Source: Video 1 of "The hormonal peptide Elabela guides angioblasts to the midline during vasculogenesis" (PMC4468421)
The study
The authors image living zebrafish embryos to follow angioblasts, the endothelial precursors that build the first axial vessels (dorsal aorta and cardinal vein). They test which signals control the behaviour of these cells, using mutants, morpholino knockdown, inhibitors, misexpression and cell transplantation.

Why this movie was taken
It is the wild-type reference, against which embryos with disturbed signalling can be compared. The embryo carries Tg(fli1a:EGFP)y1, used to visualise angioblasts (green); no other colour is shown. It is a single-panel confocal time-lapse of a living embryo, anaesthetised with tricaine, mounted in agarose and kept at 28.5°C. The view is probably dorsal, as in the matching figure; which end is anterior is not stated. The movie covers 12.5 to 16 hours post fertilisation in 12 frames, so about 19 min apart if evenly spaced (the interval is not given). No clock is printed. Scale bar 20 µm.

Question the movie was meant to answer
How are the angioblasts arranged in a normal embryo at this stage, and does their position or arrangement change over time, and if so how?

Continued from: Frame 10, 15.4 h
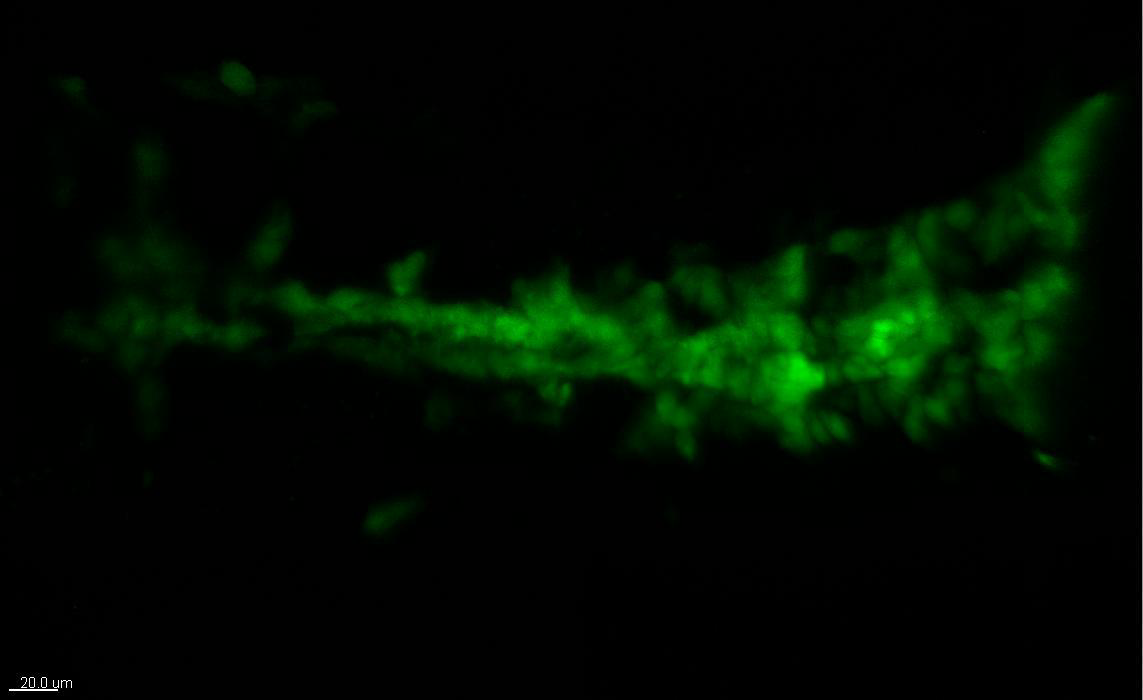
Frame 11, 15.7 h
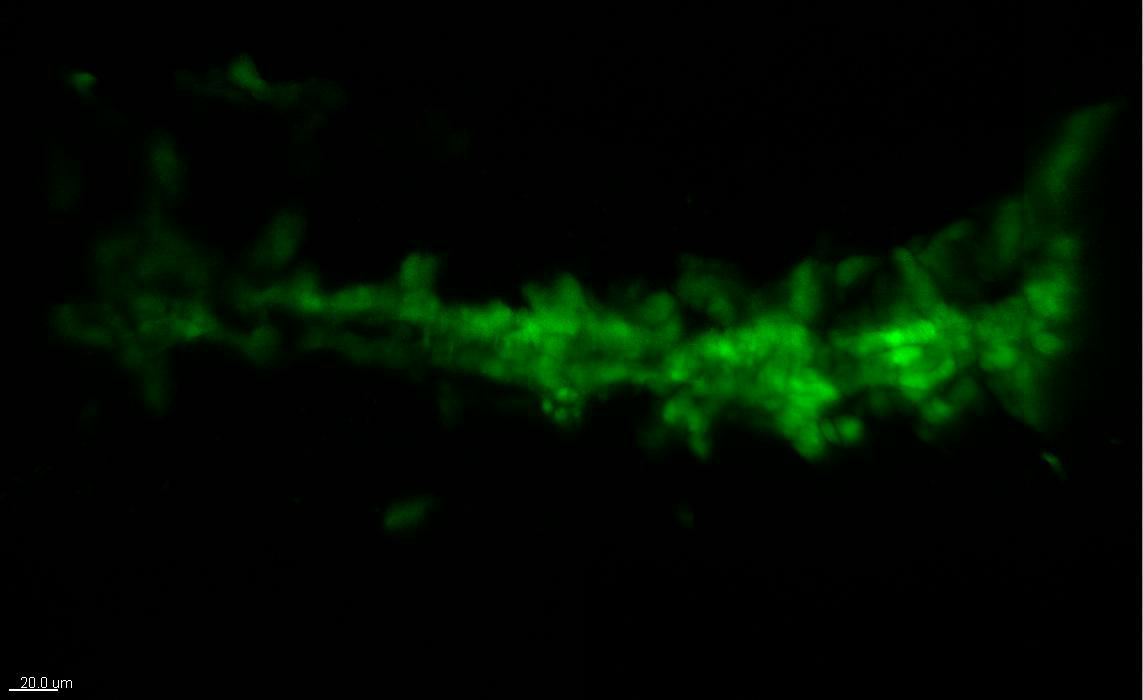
Angioblasts in the late-end group are now aligning with the body axis, repeating the sequence seen in the first cord. The scattered bright cells of 15.4 h have become two or three parallel cells stretched lengthwise, while fainter cells on one flank draw roughly 5–8 µm inward. Turning after arrival therefore seems to be a general step, whether cued by midline tissue or by neighbours. The group is also linking more strongly to the cells at the end of the field. Toward the node, which still ends bluntly, only the same faint signal crosses the gap, so axial linkage remains incomplete there.

At the sparse end, the bright end of the main strand re-extends by about 15 µm, and the strand now clearly consists of two lines of cells with a gap between them. The once-arched cell shortens and broadens on the cord, settling into it. Another cell at the cord's edge breaks into small bright bodies, perhaps blebbing or dying.

Several isolated cells shift a few micrometres the same way along the axis, so the lone lateral cell's axial movement is probably partly drift.

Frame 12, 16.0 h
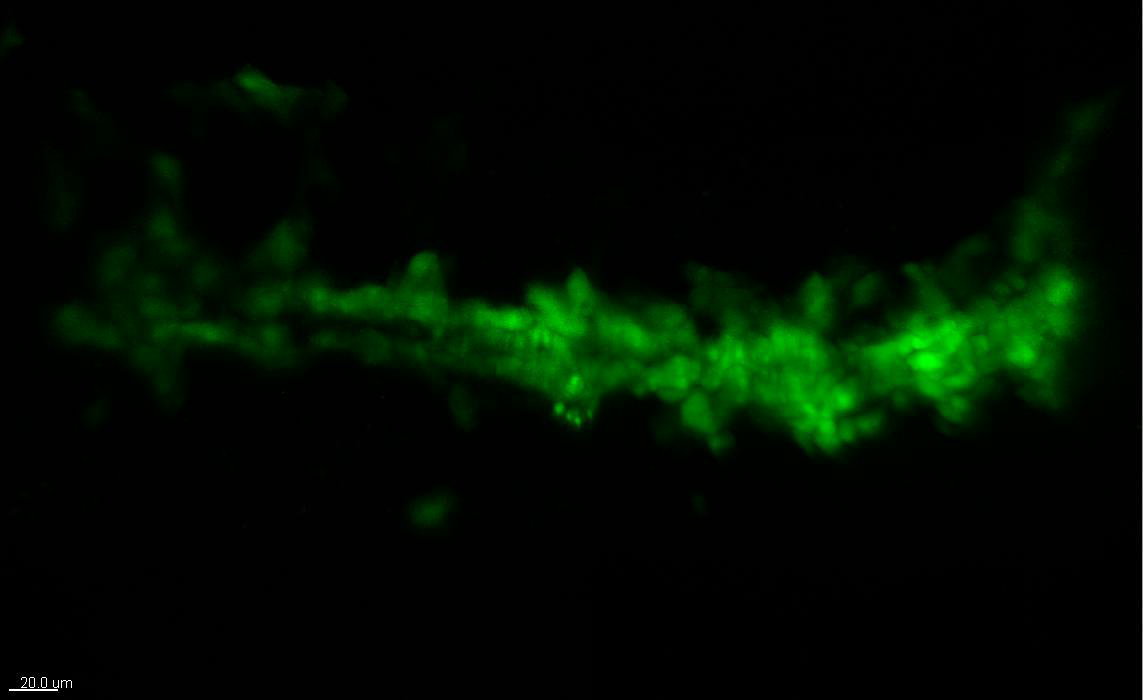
Angioblasts have now joined into one nearly continuous midline cord spanning about 400 µm. The late-end group merges broadly with the cells at the end of the field. On its other side it is joined to the node only by the same dim signal as at 15.7 h, so this is still the weakest link in the brighter half. The node itself has lost its blunt edge and spread into several cells. The group's lengthwise cells are now shorter and more irregularly stacked, so the alignment I described at 15.7 h is partial or still being rearranged as cells pack in. Two rounded cells beside the node now sit against its edge, and the remaining lateral cord thins, consistent with late recruitment.

Isolated cells on opposite flanks move differently: one slides about 10 µm along the axis and hardly inward, the other about 3 µm along and 4 µm inward. Shared drift therefore cannot explain all of the first cell's movement. The small bright bodies persist, favouring a dying cell.

Over 3.5 h, two bilateral cords have become one axial cord, mostly 35–75 µm wide. At the sparse end its two lines remain separate, but arterial or venous identity cannot be read from this reporter.

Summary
Angioblasts build the first axial cord by leaving two lateral populations, crossing to the midline, turning along the body axis and joining. At 12.5 h they lay in two stripes 130–180 µm apart, with a few faint cells of the sparse half already near the midline. From 12.8 h, clusters of elongated cells extended inward ahead of the cords' slower inward shift, suggesting active migration plus tissue convergence. Followers stayed connected to most leaders, and the fastest advanced in bursts of about 1.6–1.8 µm/min. By 13.5–13.8 h early arrivals had turned and linked into an axial strand; cells from the opposite side aligned beside it at 14.1 h and largely merged by 14.4 h. Both ends of the field were bridged later, at 14.7 h, and the bright end then thickened as its flanks emptied. By 16.0 h a nearly continuous cord spanned about 400 µm, with some cells still outside it. Some links dimmed and recovered without visibly breaking. Earlier zebrafish work places this cord beneath the notochord, in a space opened as the notochord separates from the endoderm (PMC8863375); here the guiding tissues, junctions, lumen and arterial or venous identity cannot be seen.

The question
In this embryo, angioblasts begin as bilateral stripes and converge into one midline cord over about 3.5 h. The movie answers the question of arrangement clearly: 12.5 h shows separate stripes, 13.5 h shows inward columns and early axial alignment, 14.4 h shows the two sides merging centrally while both ends stay open, 14.7–15.0 h shows those ends closing, and 16.0 h shows the near-continuous cord. It answers how they move only partly. Opposing inward movement rules out drift as the main cause, but crawling and tissue convergence cannot be fully separated without other labels. In the study's embryo lacking both apelin receptors, imaged over the same window, the two cords stay lateral and come no closer, although cells still extend processes. Convergence at the midline therefore depends on that signalling, but the receptor also acts in mesoderm migration during gastrulation (PMC9473572), so that comparison alone does not prove a direct guidance role. One embryo gives no measure of variation, and the wild-type movie by itself cannot identify the signal.

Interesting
Opposite-side angioblasts align before merging: at 14.1 h they run beside the first cord across a dark gap that largely closes by 14.4 h. Axial cues may act separately from adhesion. I am moderately sure, as depth overlap could mislead. Labelling junctions and mosaically marking each side, then disrupting VE-cadherin, would test this.

Assembly is regional: the middle joins by 13.8 h, while the bright end and the outermost sparse end are both bridged only at 14.7 h. In other zebrafish embryos migration proceeds from anterior to posterior with somite maturation (PMC8863375); that could explain a late bright end if it is posterior, but not the late sparse end. I am confident of the order, less so at the faint end, and not of its cause. Imaging several embryos with somite and notochord labels, then transplanting angioblasts between axial levels, could separate local maturation from midline cues.

Some labelled cells stay outside the cord; one remains roughly 50 µm from its edge at 16.0 h, despite moving about 45 µm along the axis since 13.5 h, partly drift. It may be a late angioblast or blood-lineage cell. Its exclusion is clear, its identity a guess. Photoconversion, longer tracking and blood-lineage reporters would tell.

